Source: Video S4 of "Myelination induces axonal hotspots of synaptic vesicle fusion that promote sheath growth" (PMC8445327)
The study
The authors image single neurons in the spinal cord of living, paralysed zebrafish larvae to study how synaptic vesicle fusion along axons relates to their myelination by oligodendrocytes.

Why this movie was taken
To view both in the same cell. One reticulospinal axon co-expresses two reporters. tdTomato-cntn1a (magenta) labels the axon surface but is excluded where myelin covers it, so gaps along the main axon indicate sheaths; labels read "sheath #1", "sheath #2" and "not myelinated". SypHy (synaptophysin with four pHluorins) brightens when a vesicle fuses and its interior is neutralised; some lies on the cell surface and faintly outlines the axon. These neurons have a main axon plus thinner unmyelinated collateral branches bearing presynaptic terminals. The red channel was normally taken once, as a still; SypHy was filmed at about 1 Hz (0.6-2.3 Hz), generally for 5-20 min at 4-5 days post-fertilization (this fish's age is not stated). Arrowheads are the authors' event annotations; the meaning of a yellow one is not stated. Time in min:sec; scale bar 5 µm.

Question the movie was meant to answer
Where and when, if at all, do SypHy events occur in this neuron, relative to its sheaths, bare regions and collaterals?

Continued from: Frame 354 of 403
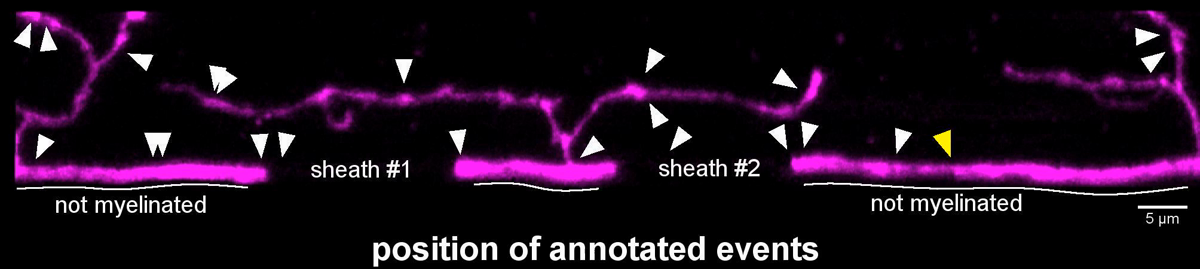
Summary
This reticulospinal neuron is partly myelinated: two sheaths cover stretches of its main axon, while the intervals between them and its collaterals remain exposed. SypHy is quenched in acidic vesicles, brightens on fusion and dims as vesicles are retrieved and re-acidified or membrane spreads.

The neuron showed no convincing fusion through 0:34, though a packet was already running beneath sheath #1. A bouton beside sheath #1 brightened at 0:50 and sheath #2's outer heminode by 1:06-1:08. Open shaft followed at 2:42 and again close by at 4:16, and sheath #1's inner heminode by 4:28. Sheath #2's outer heminode fired again at 4:58, and sheath #1's outer heminode joined by about 6:30. Candidates beneath sheaths appeared at 7:24 and 7:58. Boutons stayed active, some repeatedly, through 9:04. Signals lasted from about 20 s to over a minute, while other compact signals travelled along bare and covered axon, probably as neutral compartments.

Bouton fusion probably releases transmitter. Shaft fusion could expose or deliver cargo to oligodendrocytes, but neither cargo nor a glial response was visible. Sheath positions come from one still, so growth cannot be judged.

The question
SypHy events occur on both collaterals and the main axon, intermittently from 0:50 onward (frames 118-353). The map (frame 354) puts 11 of 23 marks on collaterals. Ten of the other 12 lie on exposed axon, both mid-interval (frames 180, 222, 301) and at three of four heminodes (frames 118, 222, 258, 301). Only two marks seem to lie within sheaths. One, about 1.5 µm inside sheath #1 (frames 305, 335), could be the edge itself. The other, 4.5 µm inside sheath #2 (frames 335, 353), appeared abruptly and held still for nearly 40 s before travelling, so fusion followed by transport is likely but not proven.

The movie answers clearly that exposed axon and collaterals both have events. It answers only partly whether heminodes are preferred or covered axon can release: this is one neuron with few events.

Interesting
1. *Heminode reuse.* Sheath #2's outer edge fired twice, about 1 µm apart. The 1.5 µm of bare axon beside each edge is roughly 7% of exposed axon yet holds four of its ten marks. Docking or calcium-entry machinery may gather there. Moderate confidence; edge positions are imprecise and the zone was chosen after seeing the marks. Compare event positions with randomised ones across many axons, and image calcium channels or active-zone proteins.

2. *Traffic beneath myelin.* SypHy packets crossed covered axon in both directions: about 15 µm under sheath #1 in 10 s (0:04-0:14), about 14 µm under sheath #2 just before its heminode fired again (4:22-4:42), and all of sheath #2 at about 1 µm/s (6:46-7:02), after which signal climbed the central collateral (7:10-7:24). Their speeds suit motor transport, so transport is very likely. Whether they are unfused carriers that are not fully acidic or recently retrieved vesicles is unknown, as is whether they feed heminodes. Photobleach the surface SypHy, briefly acidify the medium to separate surface from internal signal, and image faster with a second vesicle marker.

3. *Variable persistence.* Signals at the same heminode lasted about 20 s, then almost a minute, the second joined by a compartment arriving from bare axon. The bouton beside sheath #2 re-flared on alternate sides while still lit. Repeated fusion, arriving cargo or variable retrieval could explain this. The variation is clear, its cause mostly unknown. Image faster with calcium, and block re-acidification or endocytosis.

